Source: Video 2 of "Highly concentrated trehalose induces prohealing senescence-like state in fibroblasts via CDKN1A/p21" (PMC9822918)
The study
The authors add trehalose, a nonreducing disaccharide of glucose, at high concentration to primary human dermal fibroblasts, in flat culture and in collagen gels used to build skin equivalents, and test what it does to the cells.

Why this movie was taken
It is one of a set of four time-lapse movies comparing fibroblasts given vehicle, trehalose at 30 mg/ml, trehalose at 100 mg/ml, or sucrose at 100 mg/ml. This one is the lower trehalose dose, 30 mg/ml. The cells are a monolayer of normal fibroblasts isolated from human skin. It is a single panel of phase contrast microscopy in grey, with no fluorescent marker or stain. There are 156 frames; the printed clock starts at 0 h and the date stamps run from 16 to 18 March 2019, about 51 h 40 min in all, which works out to about 20 min per frame. The scale bar at lower left is 10 µm. The exact moment trehalose was added relative to the first frame is not stated.

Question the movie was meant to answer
What happens, if anything, to the shape and number of the fibroblasts over time in medium with this dose of trehalose?

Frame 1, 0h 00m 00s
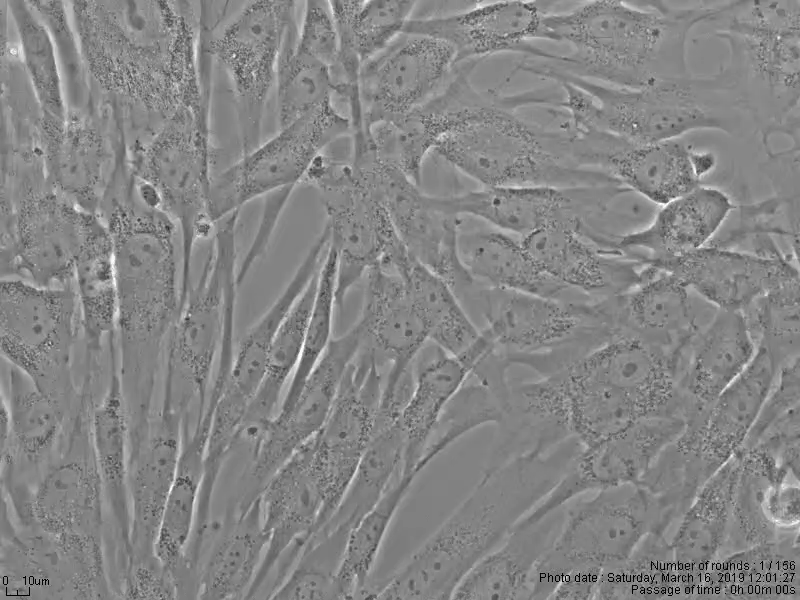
Dermal fibroblasts are the skin's matrix-building cells. In flat culture they grip the substrate through focal adhesions, pull on it with actin stress fibres, and crawl and divide until crowding slows them. Here they form a nearly confluent sheet: spindle-shaped cells lie in parallel bundles on one side, while broader, flatter cells spread on the other, with a few cell-free gaps still open to migration or division. Most look viable and well attached, with smooth oval nuclei, distinct nucleoli, and granules around the nucleus that are probably mitochondria, lysosomes and lipid droplets, though phase contrast cannot tell them apart. Two cells are rounding up, one refractile at the edge of the field and a broader one among the spread cells toward the upper right; either could be entering mitosis or detaching. A few small dense bodies are probably remnants of dead cells.

Trehalose crosses mammalian membranes poorly and is thought to enter mainly by endocytosis. In human fibroblasts it activates the transcription factor TFEB and raises lysosomal gene expression [PMC5303831]. At 30 mg/ml it also adds roughly 80–90 mOsm, so osmotic water loss could act alongside any sugar-specific signal; the sucrose movie helps separate these, although at the higher dose. No obvious shrinkage or widespread vacuolation is visible, but because the time of addition is unstated, this frame may not be an untreated baseline. The test is whether cells now divide, die, or change shape.

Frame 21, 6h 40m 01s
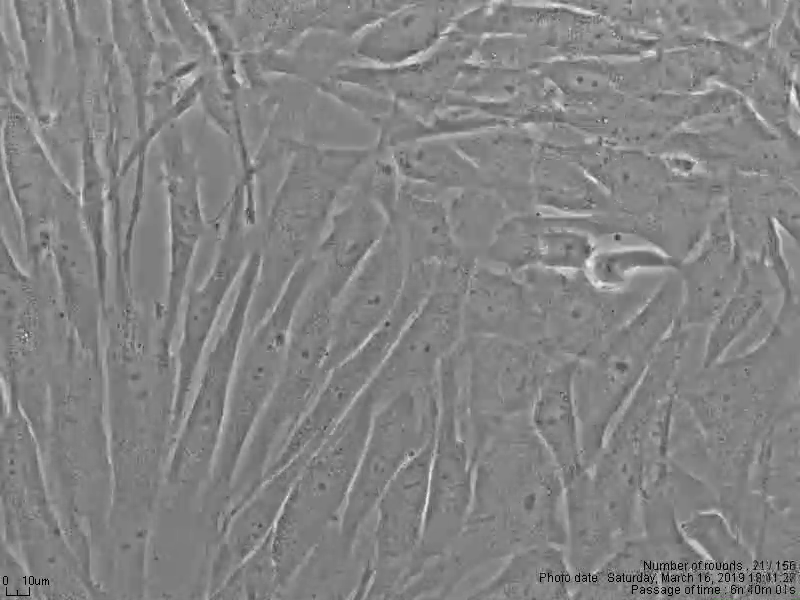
The fibroblasts are dividing as well as moving under this dose. At least four complete division over about 6 h 40 min: one at upper right by 40 min, one at upper left by 2 h, one at lower right by 5h 40m, and one at centre-right just now. In each, a spread cell becomes a large, dim sphere as adhesions release and the cortex stiffens, then splits and leaves two bodies that flatten within 20 to 40 minutes. The newest was a spindle an hour ago; its two daughters lie side by side, one still drawn into a tapering tail, probably an old process or retraction fibre.

The sheet also rearranges. Cells close the large gap in the lower centre, most of it within the first few hours, while the bundle beside it stays aligned and its cells look longer and narrower. Contact guidance between neighbours, with Rac-driven protrusion at the front and actomyosin retraction at the rear, probably drives this. Toward the upper left, cells thin into strands and small gaps reopen, so movement redistributes cells as well as filling space.

The rounded cell at the right edge is flat within 20 minutes. Neither mass shrinkage nor vacuolation appears, weakening the case for severe osmotic injury, though compression erases the granules, so lysosomal changes cannot be judged.

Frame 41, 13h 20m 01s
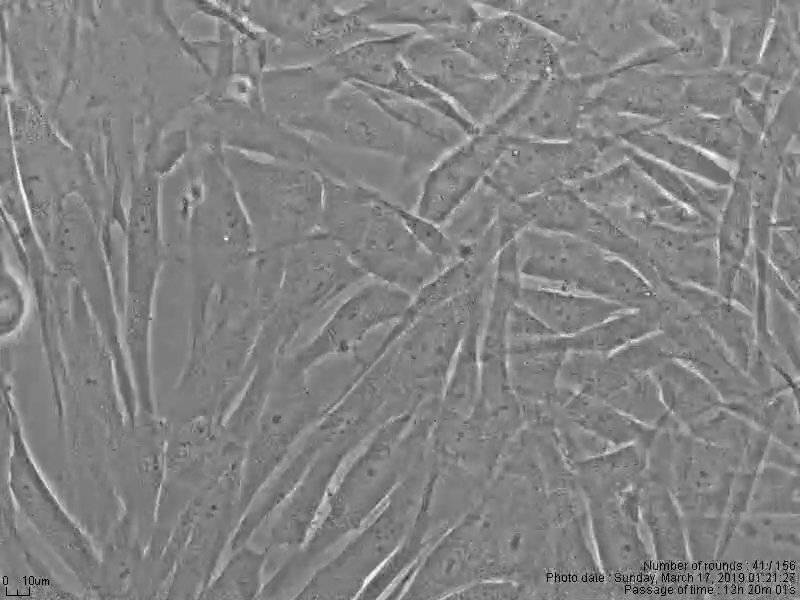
The fibroblasts are proliferating at this dose. At least nine cells in different parts of the sheet round up and split between 7h 40m and 12h 40m. Several first show a dark bar across the middle, the metaphase plate of aligned chromosomes; 20 minutes later two bodies stand apart across a bright cleft where the cleavage furrow has cut the cell, and both soon flatten. One cell in the lower right shows the whole series: spread at 8h 20m, plate at 8h 40m, two daughters at 9h. The quick sequence of cortical rounding, chromosome alignment, furrowing and respreading is what an unperturbed mitosis looks like at 20-minute sampling. A cell at lower left is slower: it stays contracted for about 40 minutes with a plate-like bar, blebs strongly at 12h, and is flat by 12h 20m to 12h 40m, so its outcome is less certain. Another cell is rounded at the left edge now.

The long gap on the left widens until about 9 to 10 h, then cells spread across it and fill much of it. On the right, broad cells give way to narrower, crossing spindles, as expected when division raises crowding. No dying patches or widespread enlargement appear, so this dose neither kills nor arrests the sheet so far.

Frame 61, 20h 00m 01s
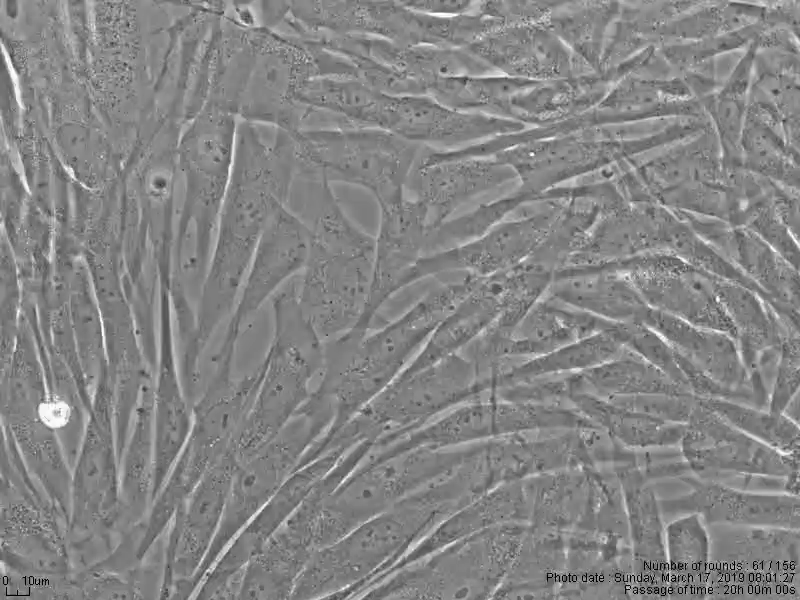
The fibroblasts are still dividing as they pack into a more ordered sheet. The rounded cell at the left edge splits at 13h 40m. Three more divide elsewhere: one in the upper centre, with a chromosome plate at 14h 40m and two daughters at 15 h, one in the central bundle at 17h 20m, and one at lower right at 19h 20m. Another rounds in the central gap near 16h 40m and is flat again within 40 minutes, probably also dividing.

Spindles that crossed in the upper and right regions now run mostly side by side, joining the lower bundle in a broad arc. Crowded fibroblasts align this way in other cultures, through contact guidance and steric collisions, so the pattern needs no trehalose-specific signal. The left gap closes by about 15 to 16 h; smaller gaps in the centre keep changing shape.

A cell at lower left takes a different course. It contracts unevenly at 18 h, becomes lumpy with a trailing tail, and by 18h 40m is a small, intensely bright sphere. It is clearly smaller and more refractile than the mitotic cells and has neither split nor respread over 80 minutes, so it is probably a shrunken, detached cell starting to die. Sharper granules here may only reflect refreshed compression, so they are not evidence of lysosomal buildup.

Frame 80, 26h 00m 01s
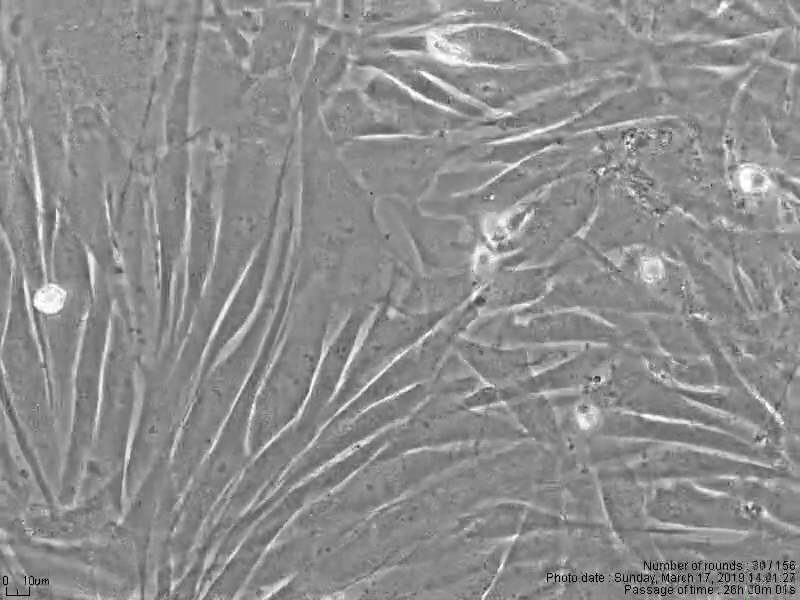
Some fibroblasts are now probably dying while others still divide. The deaths start near the top edge, where a cell contracts from about 20h 40m into a ragged bright body that never respreads. By about 23h clumps of dark granules appear on the crowded right side among shrunken, refractile cells, two of which stay near the same places until 26h. In the centre, a spread cell turns lumpy by 23h 40m, stays bright and vesicle-studded, and ends as two bright, irregular bodies. Persistence and fragmentation fit apoptosis, in which caspases dismantle adhesions and the cortex blebs; a division that failed at its last step could explain the central cell, and some debris could have drifted in.

The small sphere on the left also fails to respread over 6 h and moves along the bundle, as a detached, dying cell would.

Four cells meanwhile divide cleanly: at upper left by 22h 20m, in the lower bundle by 23h 20m, and two near the top by 25h and 25h 20m. Each forms a large, dim sphere and has two flattening daughters one frame later. Around them the left bundle becomes narrower and more parallel.

Loss is scattered rather than sheet-wide, so severe osmotic shock is unlikely; only the vehicle movie can tell trehalose stress from crowding or nutrient depletion.

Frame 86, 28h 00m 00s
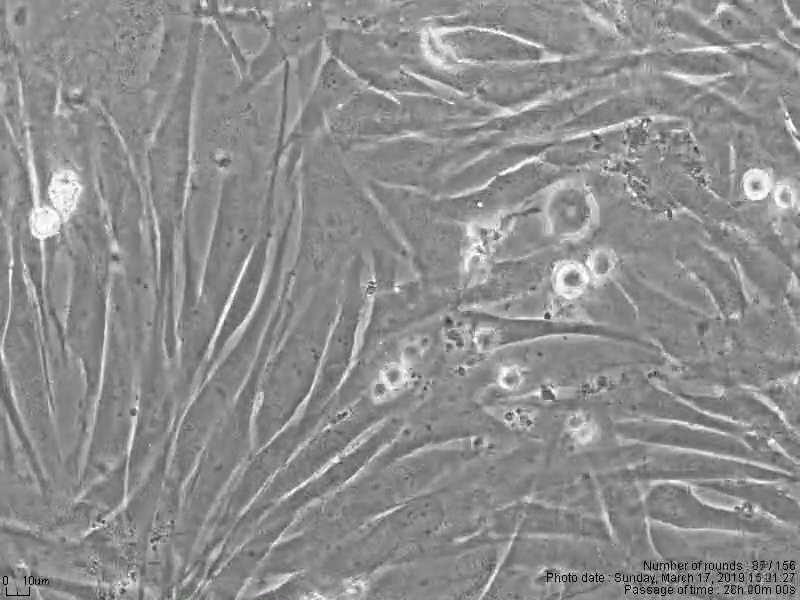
Fibroblast loss is accelerating on the right and in the centre, where several cells probably enter apoptosis within two hours. Early in the interval a spread cell or its neighbours at the centre-right seem to break into dark granular bodies and small vesicles, which then scatter. This fits caspase-driven blebbing and fragmentation, though some debris may have drifted in. More vesicles collect along the central bundle.

Next to the rounded cell on the right, another turns bright and lumpy, then spherical. These are not daughters: the smaller one was there first and drifted alongside. A much larger, dimmer ringed body has just appeared above them, where a spread cell lay 20 minutes before. Its size and modest halo match the cells that divided earlier rather than the small, brilliant spheres, so it is probably in mitosis. On the left, a cell beside the detached sphere contracts into a mottled ovoid over about an hour; its ragged, highly refractile form favours death, though delayed mitosis remains possible.

The left bundle remains attached, so damage is still patchy. Trehalose stress, crowding and nutrient depletion remain unresolved.

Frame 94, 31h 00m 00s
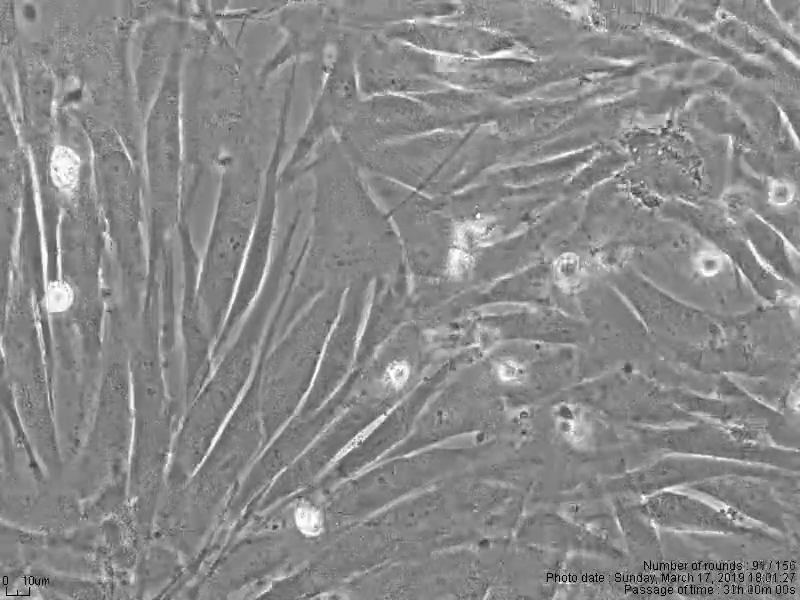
Some dying fibroblasts on the right have probably reached membrane rupture. The long-rounded cell at centre-right keeps its bright halo until about 30h 40m, then turns dim and granular within 20 minutes; its smaller neighbour fades earlier, and near the right edge another sphere gives way to a faint ghost by 30h. Lost refractility fits cytoplasm leaking out as apoptotic cells become secondarily necrotic, as happens in cultures without phagocytes, though drift out of focus could mimic it.

Division has not stopped. The large ringed body at centre-right splits into two daughters by 28h 40m, and both are flat and elongated within another 20 to 40 minutes, beside cells that are dying.

New cells still round up without dividing. One in the lower bundle contracts raggedly by 28h 40m, shedding dark granules, and remains round over two hours later. Divisions in this sheet finish within an hour, so death fits better. On the left, the mottled ovoid stays put for three hours, making mitosis unlikely, while the sphere drifts away along the bundle.

Most fibroblasts remain attached and aligned; the cause of the losses remains unresolved.

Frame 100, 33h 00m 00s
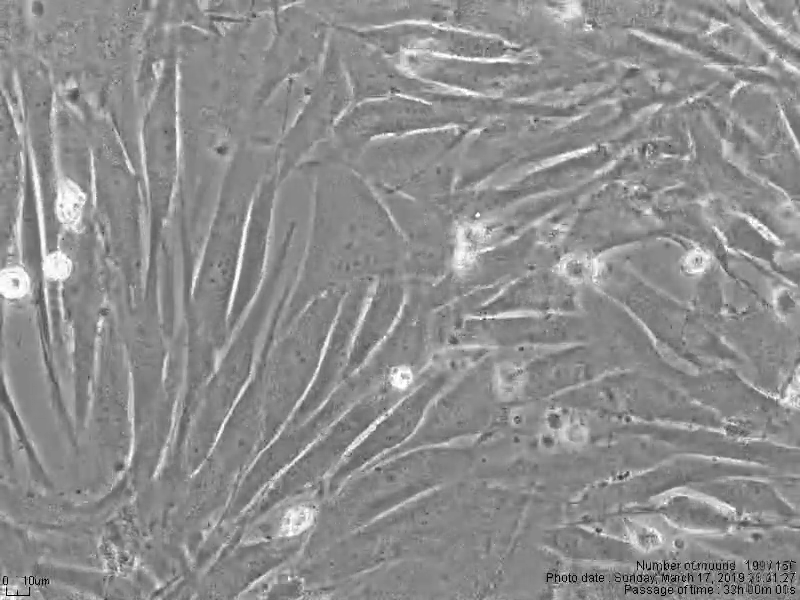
Fibroblasts keep rounding up at a few sites while their neighbours stay attached and rearrange. At the left edge, a cell pulls in its bright, irregular margins from 31h 20m and is a sphere by 32h, as adhesions release and cortical actomyosin contracts. It stays round for an hour without a furrow, so mitosis and detachment both remain possible. Beside it, the mottled ovoid has still not respread after about five hours and has small vesicles at its lower end, favouring death. The small sphere reverses along a thin process, so it is probably tethered or pulled by neighbours rather than drifting freely, as I suggested.

The cell in the lower bundle becomes oval and mottled, either blebbing or starting to respread. Near the centre, another fades to a granular ghost by about 32h 40m, consistent with lysis. However, a dull body at centre-right regains its halo, so dimming alone does not prove rupture.

At upper right, the dark granules disperse as spindles occupy their site; transport or uptake by neighbours is possible but unseen.

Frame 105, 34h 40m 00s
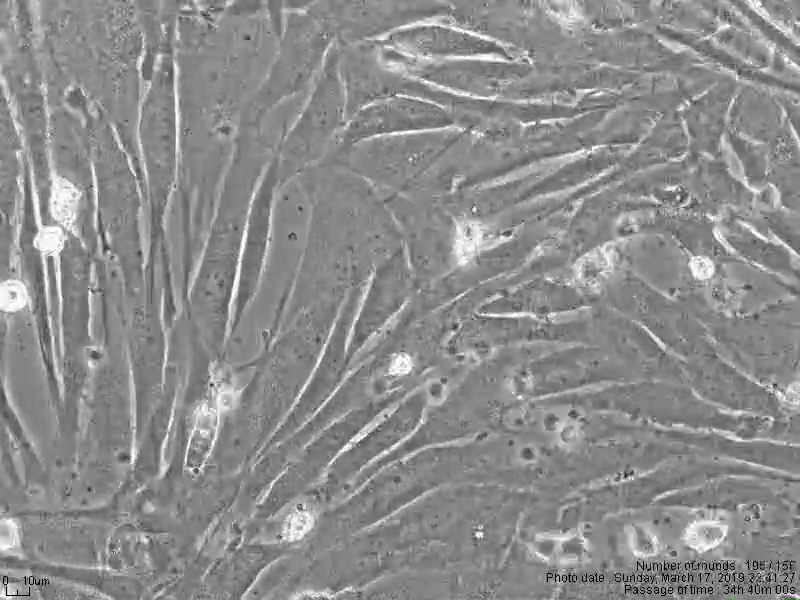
Fibroblast death has probably reached the left bundle, which had mostly held together until now. A flat, attached cell in its lower part shows a bright fleck at its tip at 33h 20m. Within 20 minutes its body is ragged and studded with dark granules, and by 34h a bright bleb sits beside a shrunken, mottled sac. Going from spread to fragmented without a smooth round stage fits apoptosis, in which ROCK-driven actomyosin contraction tears the cortex from the membrane, better than mitosis.

At lower right, a spindle contracts into a bright ovoid by about 34h 20m beside two other shrunken bodies; its fate is open. The left-edge sphere has stayed round for over two and a half hours without a furrow, so quick division is unlikely. The lower-bundle cell stays compact and mottled, weakening the respreading I suggested.

Most neighbours remain attached and aligned, so losses are still individual, although more widespread. Without the vehicle movie, trehalose cannot be separated from crowding or nutrient depletion.

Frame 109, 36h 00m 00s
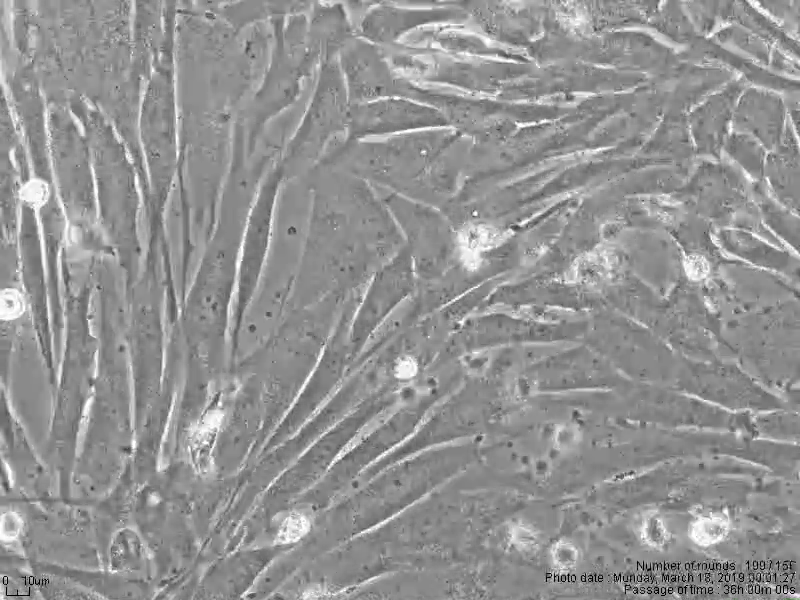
The left bundle's fibroblasts are completing deaths that began earlier. The mottled ovoid stays compact and refractile through 35h 40m, then collapses within 20 minutes into a dim, smeared patch. Abrupt loss of refractility after about eight hours without division fits membrane rupture after apoptosis; late respreading is less likely but not excluded. The neighbouring sphere stays bright and moves up along the thin process, so the two bodies have different fates.

Lower in the bundle, the fragmented cell keeps its bleb until about 35h 40m, then loses it while the remaining sac condenses into a bright, ragged mass. It has not respread, supporting apoptosis.

At lower right, the contracted ovoid and the shrunken bodies beside it become rounder and more separate, as expected when residual adhesions release. The left-edge sphere has now lasted about four hours without a furrow, making normal mitosis unlikely. Most spindles remain attached and aligned, so death is still cell by cell, with no clear replacement by division.

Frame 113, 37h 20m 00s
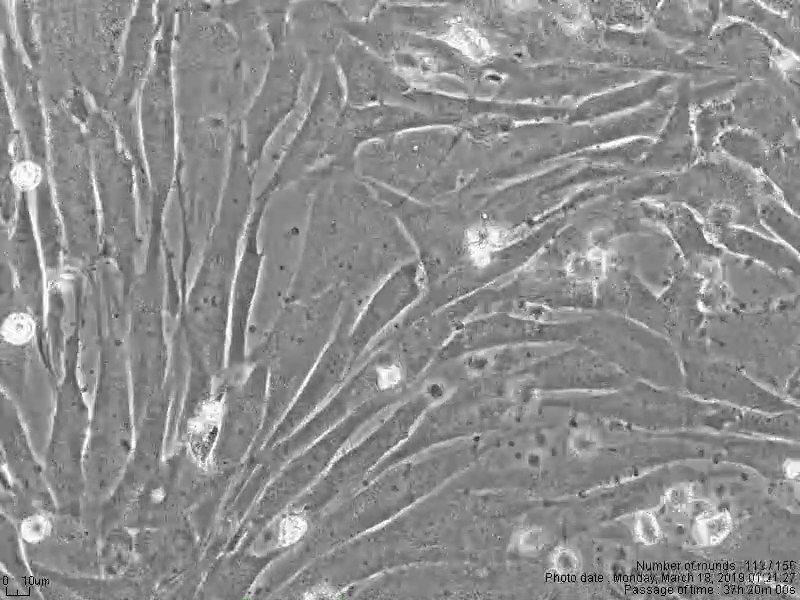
Fibroblast death now probably strikes again in the upper bundle, which lost a cell near the top edge more than half a day earlier. A spread spindle there contracts into a bright, ragged mass by 36h 20m and keeps that form for an hour. Skipping a smooth round stage and failing to respread favour apoptotic contraction over mitosis.

On the right, a rounded cell keeps its halo until 36h 20m, then becomes dim and granular within 20 minutes, as expected if its membrane ruptures. At lower right, a ringed body appears beside the two refractile cells at 36h 40m; it could be a large bleb or another cell detaching, and division is not shown.

In the left bundle, the fragmented cell stays as a bright mass over a granular sac. The collapsed ovoid's patch brightens again by 37h, so my rupture reading is less secure. The left-edge sphere, round for over five hours, shifts inward, suggesting weak attachment. Most neighbours remain spread and aligned.

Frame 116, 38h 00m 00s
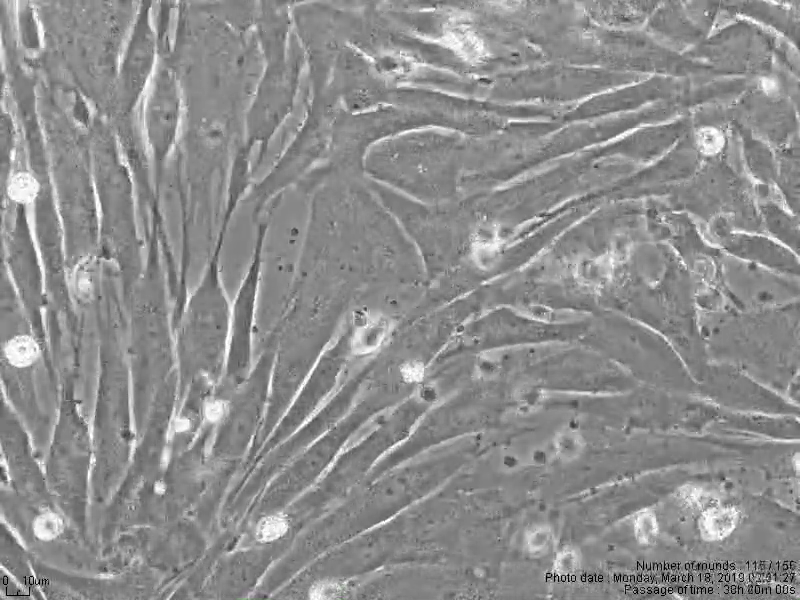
The fragmented fibroblast in the left bundle is probably finishing apoptotic disassembly. Its granular sac loses definition and its bright mass resolves into two smooth refractile bodies with a smaller fragment nearby, which then hold their form. Unequal pieces that do not spread fit apoptotic bodies pinched off by blebbing, rather than daughter cells.

Two further attached cells contract. At upper right, a broad cell with ragged margins rounds within about one frame and becomes a smooth, haloed sphere. That could be mitotic rounding or detachment, and no furrow is visible yet. In the centre, a spindle first narrows, then pulls into an uneven, ringed body beside a dark granule. This irregular collapse leans toward apoptosis, but it is too recent to exclude division.

The collapsed ovoid's patch is rounder and brighter by the end, further weakening my earlier rupture reading. The left-edge sphere, now round for about six hours, shows no division. Most neighbours remain spread and aligned, so losses are still cell by cell, and their cause is unresolved.

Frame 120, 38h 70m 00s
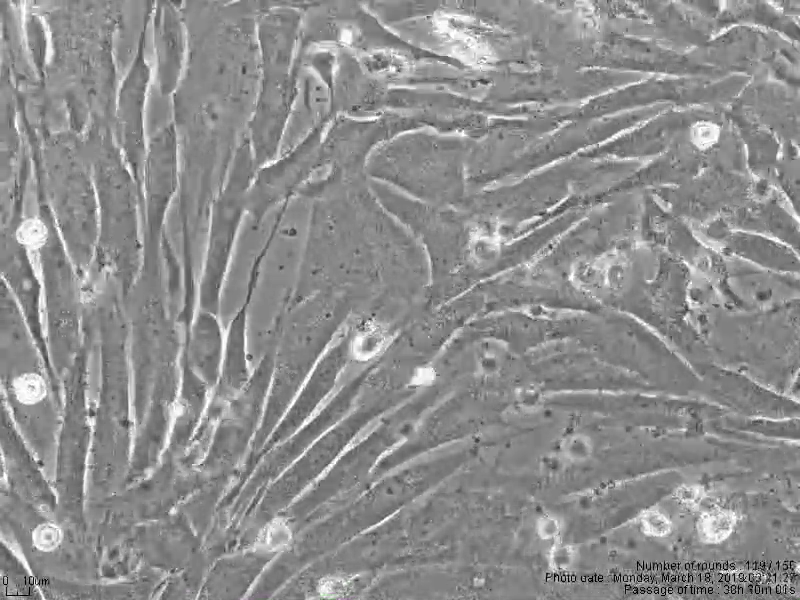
Two fibroblasts in the left bundle divide while their neighbours finish dying, so the survivors are still cycling. At its upper end, a spindle becomes a smooth, dim oval by 38h 40m and two daughters lie end to end 20 minutes later, then lengthen. Lower down, just above the fragmented cell, another rounds with a central bright band at 38h 40m, shows two lobes across a bright cleft at 39h, and leaves smooth flattening cells. Both keep the fast course of the earlier divisions, rounding and splitting within one or two frames.

The dying cells behave differently. Over about 80 minutes the collapsed ovoid loses its bright centre and breaks into a granular, scattered patch, which makes later recovery unlikely and supports death after all. The refractile pieces of the fragmented cell persist for about an hour, then the larger one dims abruptly and the other shrinks, as expected if apoptotic bodies leak; loss of focus is also possible.

The upper-right sphere has neither divided nor respread, and the central ringed body stays contracted, strengthening detachment or death for both. In the upper centre, another cell pulls in and curls its margins. Most neighbours remain spread.

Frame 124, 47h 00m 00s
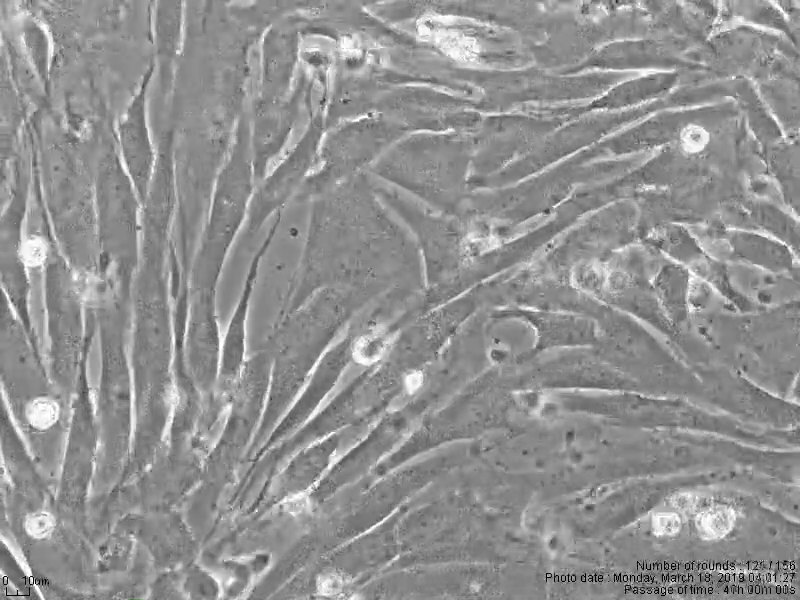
Dying fibroblasts keep losing refractility over about 80 minutes, while one cell at the bottom edge divides (frame spacing puts this near 41 h). That cell rounds into a large, dim sphere by 40h 40m and is a pair of bodies across a bright cleft 20 minutes later, the same rapid course as the earlier divisions.

At centre-right, a smooth, pale area opens beside a dull, granular body and enlarges steadily behind a bright convex rim. Its featureless interior matches the cell-free gaps seen earlier better than the granular cytoplasm around it, so neighbours are probably retracting from the remnant and baring substrate. A swollen membrane lifting off a dying cell could look similar and is not excluded.

The lower-bundle cell, compact for hours, gives way to a ragged patch within one frame, which fits lysis. At lower right, three dim ringed bodies fade to granules or ghosts shortly afterward, while two brighter neighbours keep their refractility. The upper-centre cell contracts further and becomes lumpy. The upper-right and left spheres remain undivided, making ordinary mitosis increasingly unlikely. Most spindles stay attached and aligned, so failure remains cell by cell.

